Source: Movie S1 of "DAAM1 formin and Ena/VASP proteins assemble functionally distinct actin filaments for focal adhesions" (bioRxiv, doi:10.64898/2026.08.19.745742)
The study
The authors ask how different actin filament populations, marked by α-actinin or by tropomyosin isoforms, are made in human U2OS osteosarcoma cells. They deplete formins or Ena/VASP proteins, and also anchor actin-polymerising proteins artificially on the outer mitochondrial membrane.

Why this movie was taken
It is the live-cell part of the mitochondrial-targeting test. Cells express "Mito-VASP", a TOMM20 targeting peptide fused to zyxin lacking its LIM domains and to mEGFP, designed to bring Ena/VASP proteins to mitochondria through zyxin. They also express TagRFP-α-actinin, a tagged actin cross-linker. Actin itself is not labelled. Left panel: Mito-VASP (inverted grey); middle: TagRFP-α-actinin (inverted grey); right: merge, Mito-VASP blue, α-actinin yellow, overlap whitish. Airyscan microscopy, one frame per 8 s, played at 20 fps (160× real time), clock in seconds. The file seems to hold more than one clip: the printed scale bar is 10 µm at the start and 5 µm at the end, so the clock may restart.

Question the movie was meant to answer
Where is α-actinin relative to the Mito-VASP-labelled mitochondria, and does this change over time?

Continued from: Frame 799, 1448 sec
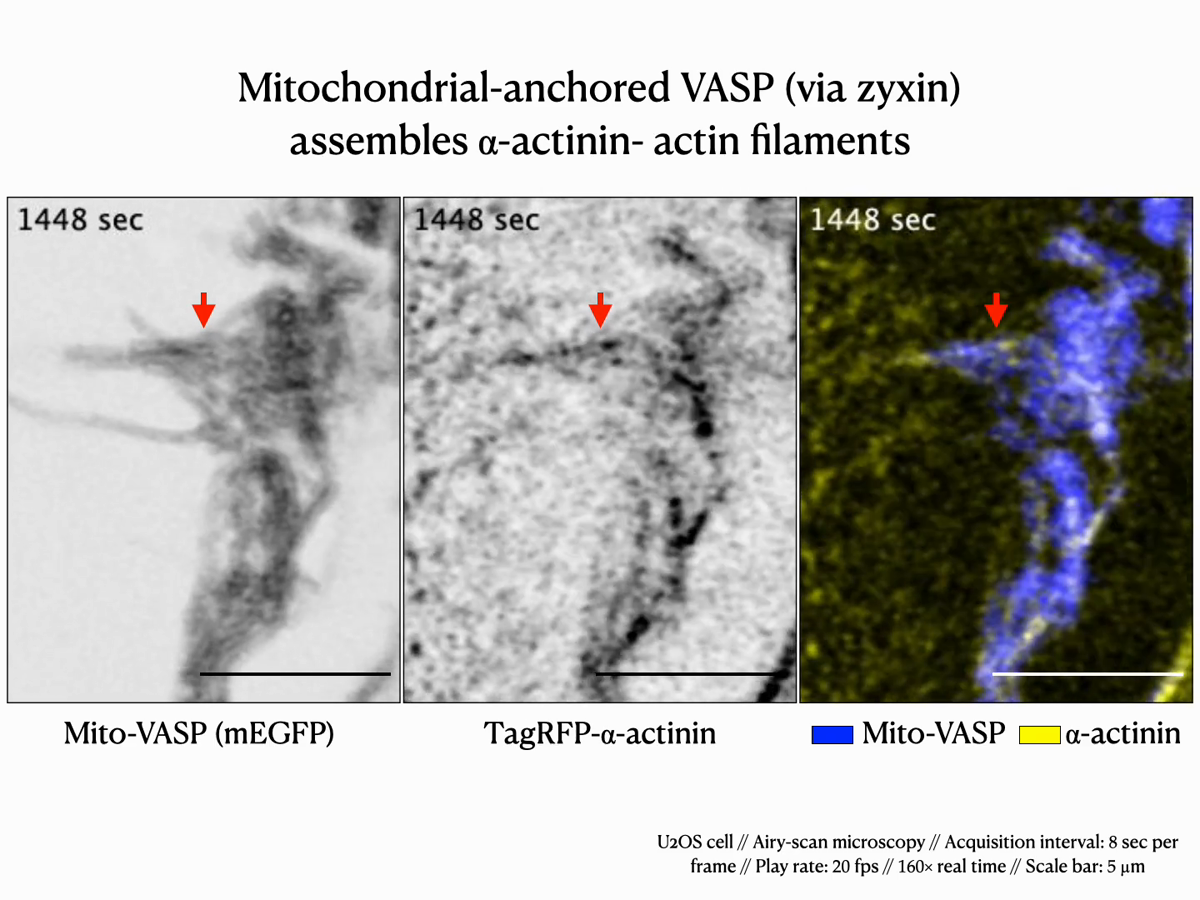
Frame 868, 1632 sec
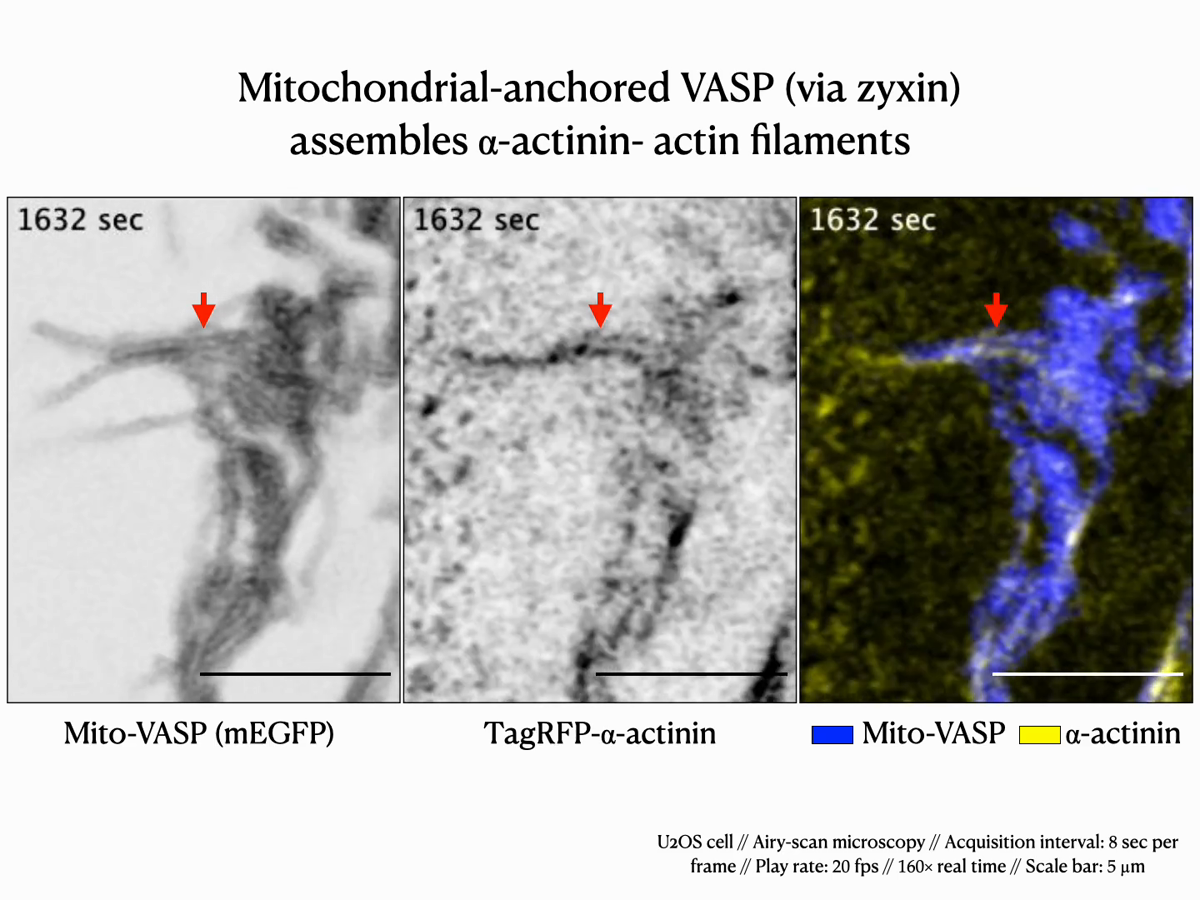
Aligned mitochondrial tubules again gain a denser α-actinin strand, then remodel it as they separate. This is a replay, so it refines the earlier account without repeating the event. The grainy strand of 1448 s becomes continuous by 1464–1480 s and densest at about 1504–1550 s, with its dense part moving toward the middle cluster. By 1568 s its outer part is faint, but a thin strand again spans about 5 µm at 1632 s, ending between the forked tips where Mito-VASP is weak. Filaments probably elongate and lose cross-links in turn, though sliding or a focus shift could contribute.

The lone lower tubule shows a faint α-actinin line at 1536 s, gone by 1568 s and hinted again near 1592 s. It is so close to background that it shows at most a sparse or brief filament association.

Meanwhile the middle cluster's beads disperse by about 1500–1520 s, and the lower limb's segments give way to one compact rod by 1632 s. α-Actinin is therefore lost and concentrated in different places at the same time, which suggests local control, while anchored Mito-VASP persists throughout.

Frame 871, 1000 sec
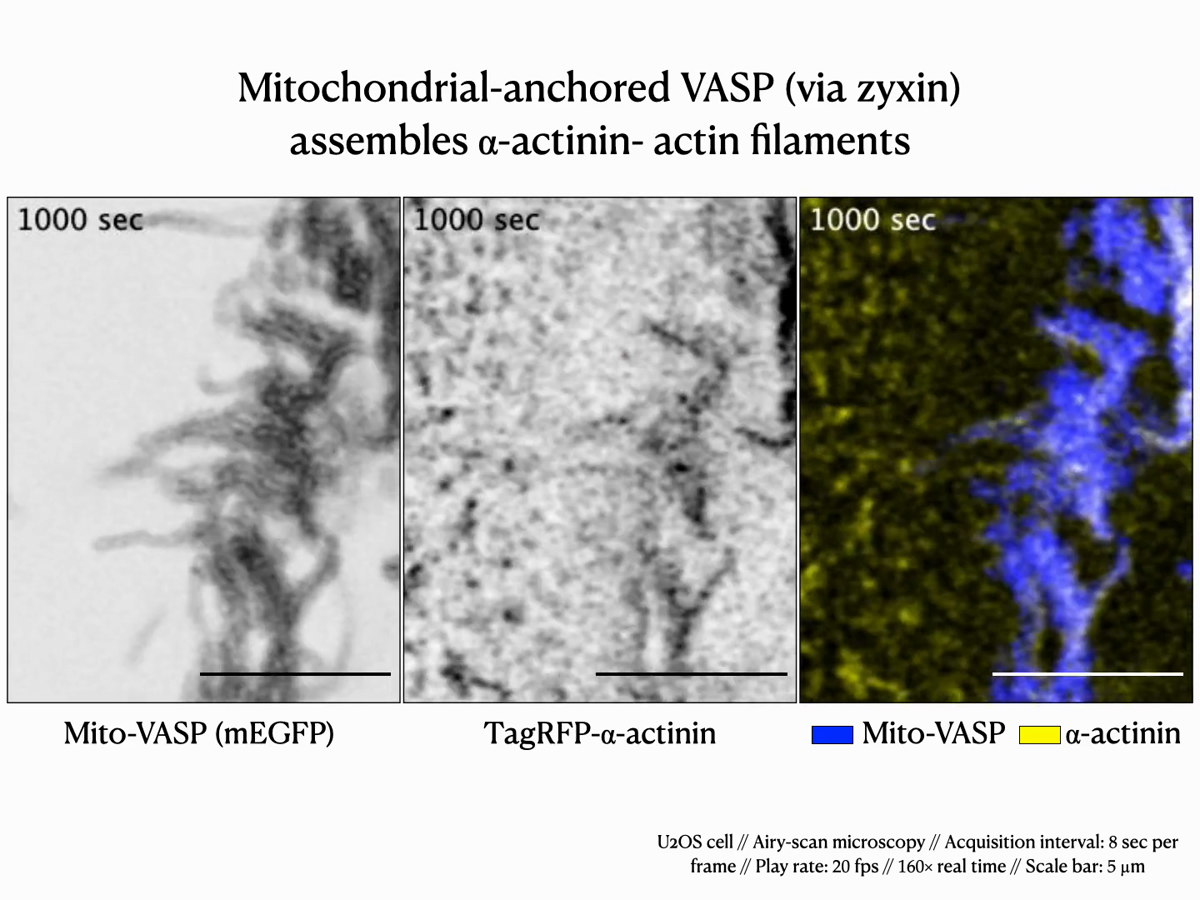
The mitochondria have not lost their strand: the enlarged clip has restarted, so 1000 s is an earlier state and adds no independent repeat. It does supply a baseline. The sideways tubules are fanned out, and the upper one already carries a faint, broken α-actinin trace, so the strand that spans about 5 µm at 1632 s probably strengthened from existing filaments rather than starting on bare membrane. VASP-driven elongation plus cross-linking, or capture of nearby filaments, could thicken it.

The middle cluster holds an elongated α-actinin patch that stops at its lower tip, close to but visibly separate from the α-actinin on the curved limb below. The membranes nearly meet there, so these look like two filament bundles rather than one continuous bundle. A curved α-actinin strand also spans the gap toward the neighbouring large bundle, where Mito-VASP is weaker, probably as filaments bridging mitochondria.

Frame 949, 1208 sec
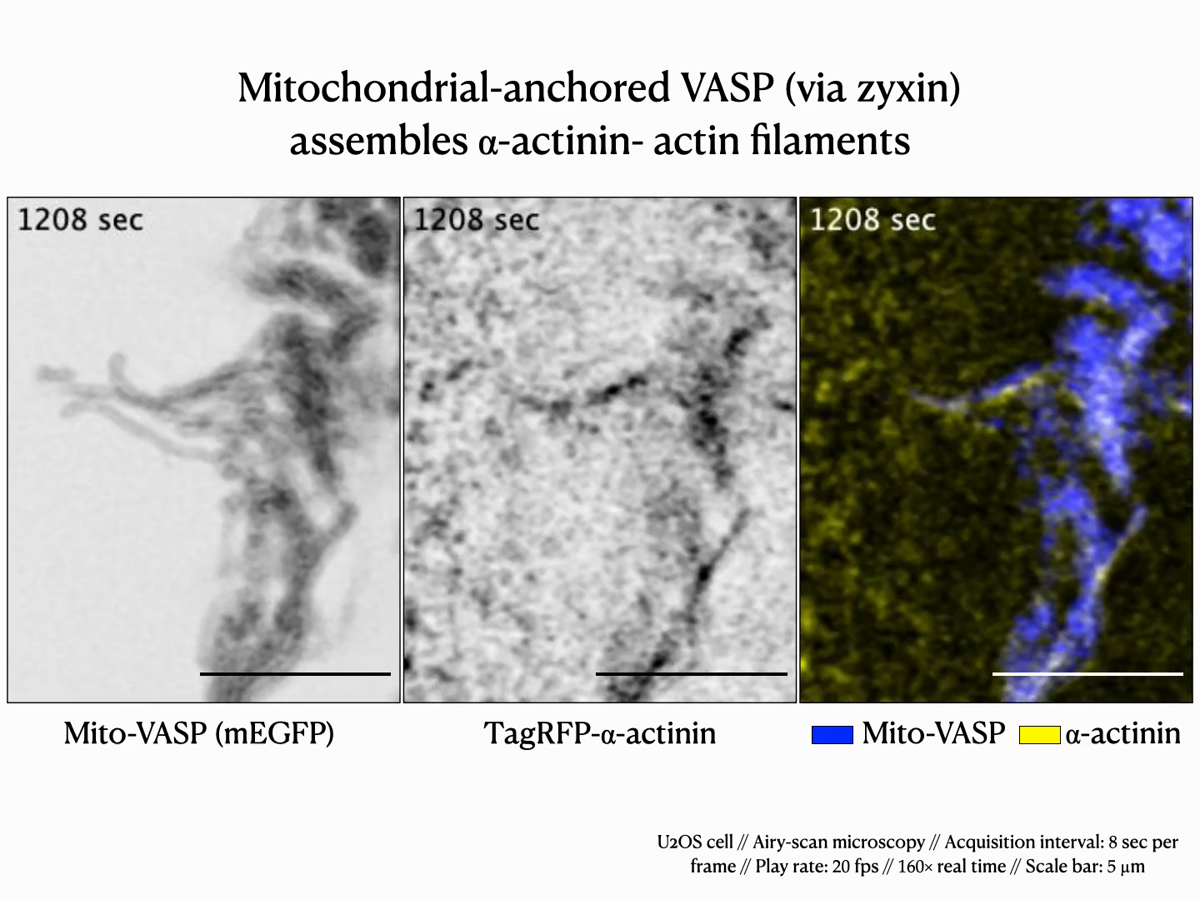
The mitochondria again shift α-actinin between neighbouring bundles. This is another replay, so it only refines the earlier account. At about 1072–1080 s the α-actinin strand reaches the tip of the leading sideways tubule. By 1112–1128 s that tubule has lengthened by roughly 2 µm, while the strand stays where it was and the new tip has none. Extension therefore runs ahead of the α-actinin-bearing filaments, probably because microtubule motors pull the tubule out, and filaments build or collect on its older, aligned part. By 1208 s the strand is dense over 3–4 µm there, beyond the weak starting trace, although the tips still carry Mito-VASP.

In the lower cluster, α-actinin is densest at the limb's base near 1058–1080 s and spreads into a continuous line along the limb by 1176–1208 s. The limb is already straight before this spread, so motor pulling or released tension could have straightened it as well as a stiff bundle.

The upper branch loses most of its α-actinin strand but keeps Mito-VASP, while α-actinin strengthens at its junction with the middle cluster. Anchored Mito-VASP is again insufficient by itself, and membrane arrangement or local filament turnover probably sets where α-actinin stays.

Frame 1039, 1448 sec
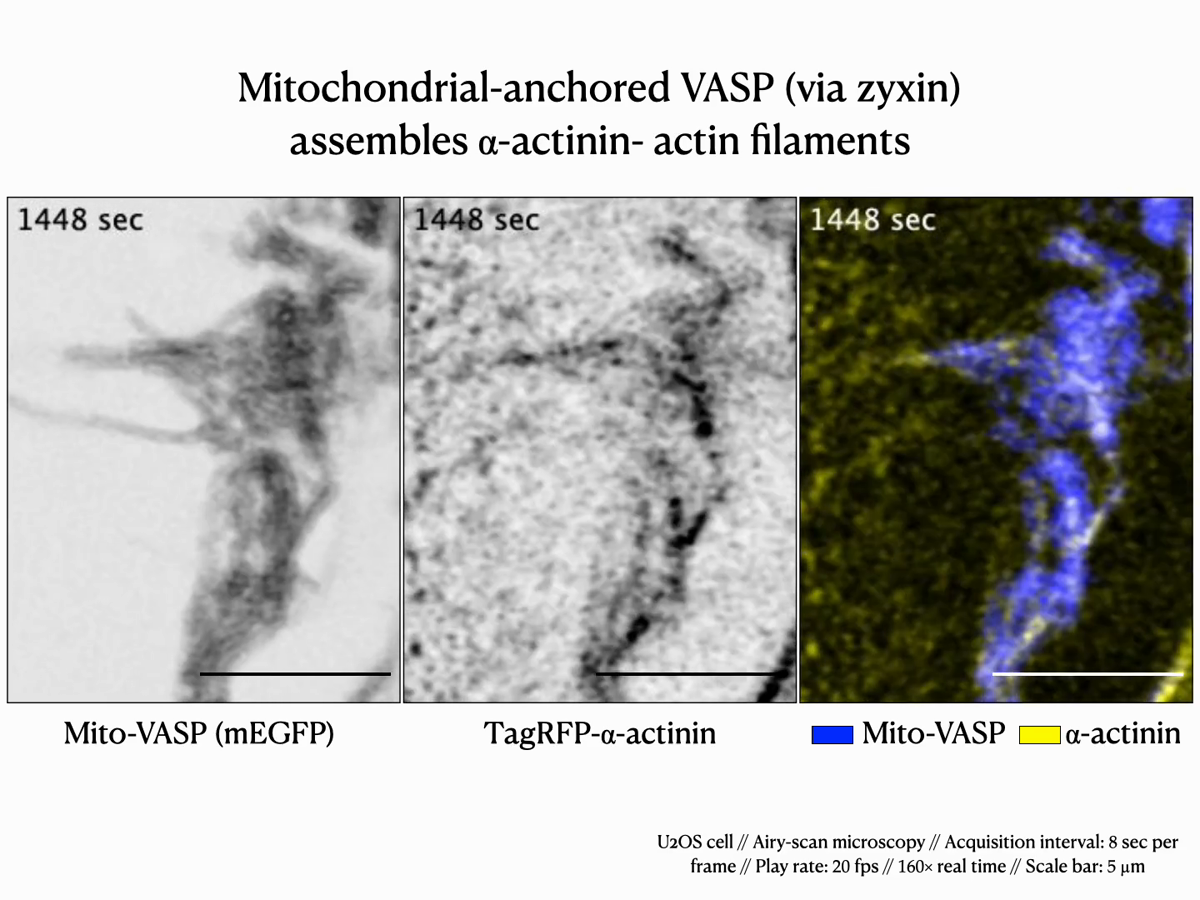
The mitochondria again let the α-actinin strand on their tapered sideways tubules thin and then thicken. As a replay, this only refines the earlier account. The strand is weak at about 1250–1288 s, briefly longer near 1300 s, weak again at 1328 s, strong at 1368 s and about 5 µm long at 1416 s, then becomes shorter and grainier by 1448 s. A gain of about half in contrast within 40 s fits VASP-driven elongation plus cross-linking, or rapid gathering of nearby filaments.

The outer strand looks membrane-free in the merge, yet the Mito-VASP panel shows a thin tubule there at 1416 and 1448 s. At these times the filaments therefore still lie along membrane, and the merge alone cannot show filaments extending off it.

The lower lone tubule lengthens by at least 2 µm after 1328 s without clear α-actinin, so this extension probably depends on microtubule motors rather than an α-actinin-rich bundle. In the lower bundle, α-actinin peaks at the base around 1368 s, then thins as the limb's strand breaks into segments, again suggesting local turnover or sliding.

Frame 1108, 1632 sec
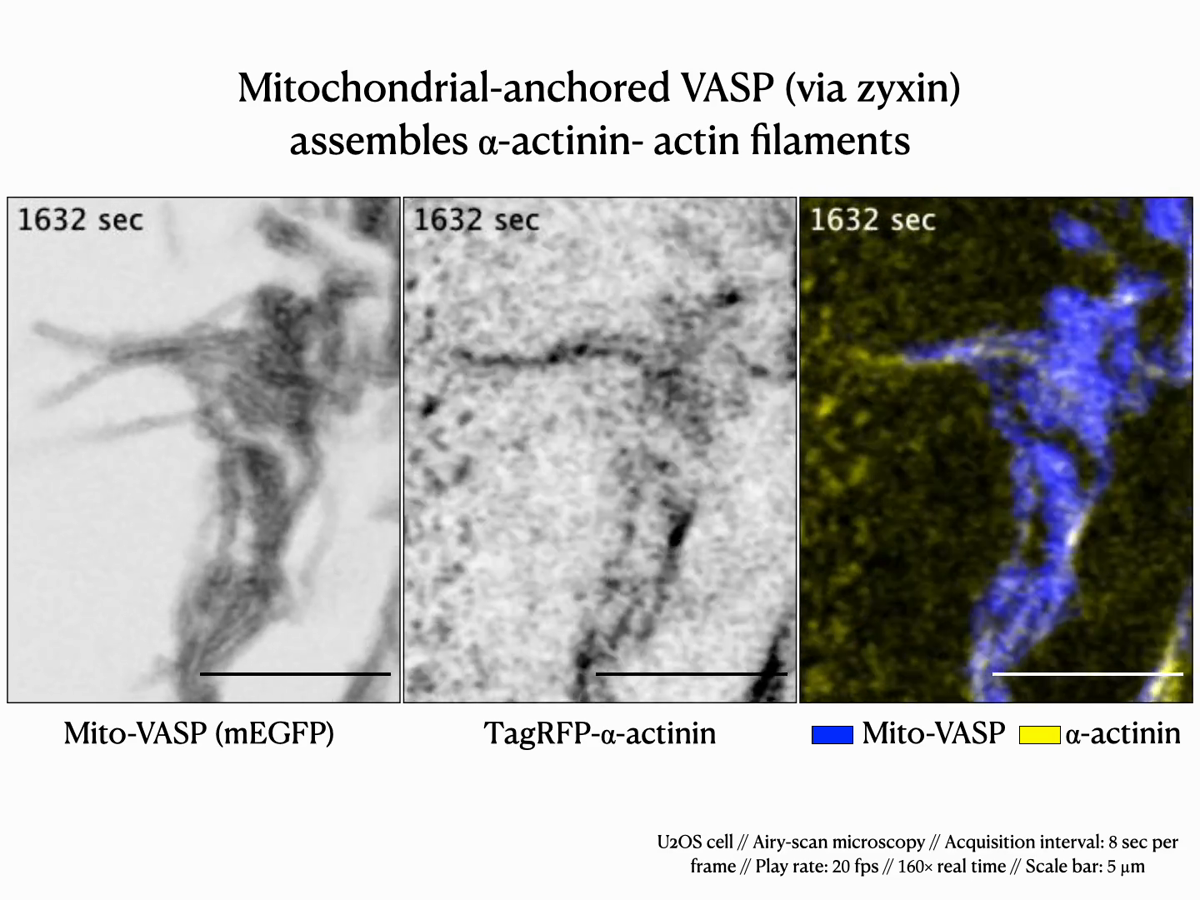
Aligned mitochondrial tubules again build a dense α-actinin strand and then redistribute it as their tips separate. This is another replay, so it adds only detail. The grainy strand is continuous over nearly 5 µm by 1480 s, concentrates into a short segment near the middle cluster by 1576 s, and is long but thinner at 1632 s. Changes within 30–60 s suggest filament turnover, with VASP-driven elongation and changing cross-links, although sliding or focus could contribute.

At 1632 s the strand's outer 1.2 µm or so lies between the forked tubules, where even the Mito-VASP panel shows almost no signal, and direct zyxin binding explains this part poorly. Eight seconds earlier weak Mito-VASP still overlapped it. The arms may therefore have peeled away from filaments formed along them, which need not have grown off the membrane; movement between the two channel exposures could exaggerate the gap.

The lower limb already carries a rod by 1544 s; it thins by 1608 s and is compact again at 1632 s, so it fluctuates rather than forming once at the end. The middle cluster's beads are already diffuse by 1512 s, while its Mito-VASP persists.

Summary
In these cells, zyxin without its LIM domains is anchored on mitochondria. It is expected to recruit Ena/VASP, which elongates actin filaments at their barbed ends, while α-actinin cross-links them. Mitochondria already carry α-actinin at 0 s, so the start of assembly is unseen. A dense rod about 5 µm long persists to 512 s, weakens visibly by about 656 s and loses more than half its signal by the end. Its shortened remnant and a neighbouring strand present from the start then form a V. Bleaching explains only part of this loss.

Meanwhile, tubules extend sideways from the middle cluster, clearly by 704–864 s, perhaps pulled by microtubule motors. A thin α-actinin arc among them fades by 928 s. A strand along the tubules forms by about 1072–1120 s, fluctuates until 1328 s, strengthens by 1368 s, is densest near 1500–1550 s and still spans about 5 µm at 1632 s. Lower bundles also gain and lose segments. The mitochondria therefore carry a fluctuating α-actinin array, probably cross-linked filaments that turn over or slide. Later restarts of the clock are replays of the same cell.

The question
Α-Actinin lies in rods and strands on or between a subset of Mito-VASP mitochondria, often along aligned tubules, while much of the Mito-VASP surface carries little. The pattern changes over time: the 0 and 512 s frames show the persistent rod, and about 1008 to 1536 s shows a trace near background become a strong strand. Across the movie the cytoplasm loses about half its α-actinin signal but Mito-VASP membranes only about an eighth, so relative enrichment rises, although spillover between channels or changing focus could contribute.

The movie answers the location question clearly for this one cell. It only partly supports the title's claim of filament assembly, because actin and VASP are not directly labelled, zyxin can bind α-actinin and filaments may be captured. Purified zyxin, VASP, α-actinin and profilin-actin can polymerise and bundle filaments in the presence of myosin, and zyxin's short N-terminal fragment did not form droplets with α-actinin alone (PMC11118565), which argues against direct binding as the whole explanation. In the study's companion movie, mitochondria bearing DAAM1 carry tropomyosin 3.2 with little α-actinin, so enrichment is not general to actin-assembling mitochondria. That comparison does not separate zyxin from VASP; no Ena/VASP-binding mutant is shown.

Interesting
1. Between about 1080 and 1128 s one tubule extends roughly 2 µm past its α-actinin strand, which stays behind. The extension is therefore not led by an α-actinin bundle, and filaments collect on older, aligned membrane. Confidence is high for the order, low for motors as the cause. Nocodazole and a microtubule label would test it.

2. The strand gains about half in contrast within 40 s (1328–1368 s) while Mito-VASP persists, so local filament turnover or sliding may limit α-actinin. Confidence is high for the fluctuation and low for its cause. Photobleaching recovery of actin and α-actinin, and acute latrunculin treatment, would help separate these.

3. At 1632 s the strand's outer 1.2 µm or so lies between forked tubules with almost no Mito-VASP, although weak Mito-VASP overlapped it 8 s earlier. Membranes may peel away from filaments formed along them. Confidence is moderate. Actin labelling with faster three-dimensional imaging would test it.

4. α-Actinin often strengthens where tubules align, but the strand also survived splaying and thinned despite alignment. Confidence that alignment matters is low. Zyxin mutants unable to bind Ena/VASP or α-actinin, and α-actinin depletion, would test this.

